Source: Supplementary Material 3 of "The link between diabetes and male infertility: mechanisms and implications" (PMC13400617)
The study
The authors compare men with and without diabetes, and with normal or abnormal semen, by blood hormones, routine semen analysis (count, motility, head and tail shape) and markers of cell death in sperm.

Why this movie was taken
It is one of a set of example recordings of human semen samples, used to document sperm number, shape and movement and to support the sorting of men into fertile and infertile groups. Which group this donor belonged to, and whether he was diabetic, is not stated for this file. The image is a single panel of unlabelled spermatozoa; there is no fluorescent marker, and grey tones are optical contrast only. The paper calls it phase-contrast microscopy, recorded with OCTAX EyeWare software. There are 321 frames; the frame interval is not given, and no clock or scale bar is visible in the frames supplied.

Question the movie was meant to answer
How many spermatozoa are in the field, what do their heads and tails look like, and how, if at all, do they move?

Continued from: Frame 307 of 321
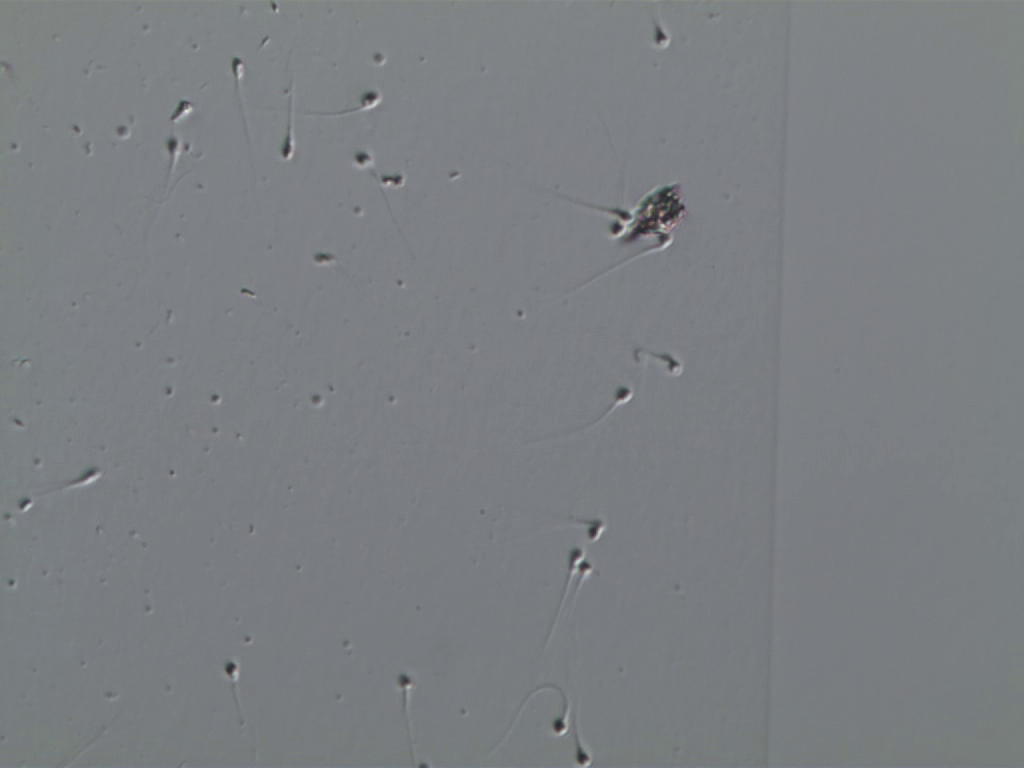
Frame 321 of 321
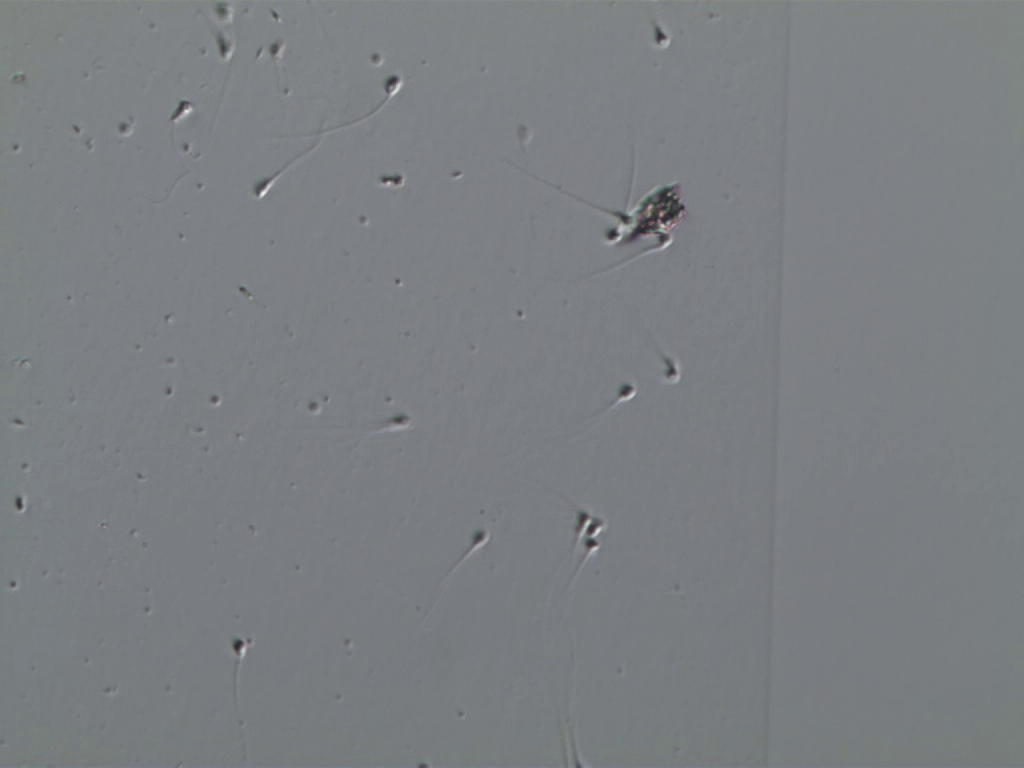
A three-sperm group forms where the close pair, still swimming together, climbs into the sperm just above. All three heads then barely advance, so contact with the third cell probably stalls the pair; adhesion or plain obstruction could do this. Contact does not always hold, because one climbing swimmer meets a descending sperm head to head, slides past along its tail and keeps going. The descending cell then veers aside, its tail curving.

Low in the field, an arched-tail sperm stays put for about half the interval, then abruptly unbends and swims out below, so a still arch need not mean an immotile cell. The fastest sperm crosses nearly straight toward the drop edge, about twice as far as another heading obliquely upward. The "hook" was the faint, deeper swimmer, which moves off and leaves the stalled cell behind. At the clump, held tails still shift.

The movie thus ends with mixed motility: progressive, stalled and apparently immotile sperm share one fluid. It cannot show whether diabetes contributes.

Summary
Human sperm swim when axonemal dyneins, powered by ATP, bend the flagellum and push the head forward. Times are frame numbers, since the interval is unknown. Repeated stage moves, nearly all along a probable drop edge (for example 32–35, 84–88 and 264–267), carried cells passively, so the pauses give the reliable view of swimming.

Sperm sharing the same fluid behaved very differently. By frames 32 and 84, some progressed steadily while others crept or held still. At 88–115, two sperm heading for the edge curved back into the drop. At the crowded stop (120–160), about three-quarters of the tailed cells did not advance; by 200, most at another stretch were swimming. A three-sperm cluster tightened between 160 and 200. A granular clump held sperm by their heads from 242 onward, and at least one held tail kept moving. Between 242 and 264, and again by 321, an arched tail that had been still unbent and its cell moved. At 267–307, two sperm left a bunch and swam together; by 321 they barely advanced after meeting a third.

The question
Partly. Each stop shows roughly nine to twenty sperm with a visible tail (84, 88, 120, 238, 242), plus many small tailless bodies, but depth, changing fields and the unknown volume prevent a concentration. Most readable cells have a compact head and one long, thin tail. Some look abnormal: a bent, tailless body (1) and short, thick cells (120, 200), though focus could mimic these. Relief shading hides acrosomes and vacuoles. Movement is answered best: progressive, creeping, stalled and apparently immotile sperm coexist (32, 84, 160, 238, 321). Without scale or timing, speeds and formal motility grades cannot be given. Donor group and any diabetic effect are not addressed.

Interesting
First, some arched, still tails later unbent and the cells moved (242–264, 307–321). This could mean intermittent beating, perhaps through calcium or ATP fluctuations, or release from a weak hold, as seen in loosely tethered mouse sperm (PMC4354980). I am confident of the restart but unsure of its cause. Long, timed tracking with calcium imaging on non-stick surfaces could separate these, and would test whether short recordings overcount immotile sperm.

Second, contact holds sperm selectively. The clump trapped one arriving sperm (242–264). A cluster kept one arrival (160–200), yet one sperm swam away from it (120–160) and another bore aside from it (200–211). Surface chemistry or approach angle could explain this. Retention is clear, but its mechanism is not. Antibody-binding assays, mucus stains and head-membrane labels could test it.

Third, a close pair swam upward together, then barely advanced on meeting a third, already stalled cell (267–321). Adhesion could couple their beats, but chance pairing is possible. With one example, confidence is low. High-speed imaging could measure beat synchrony, and gentle flow could test attachment.

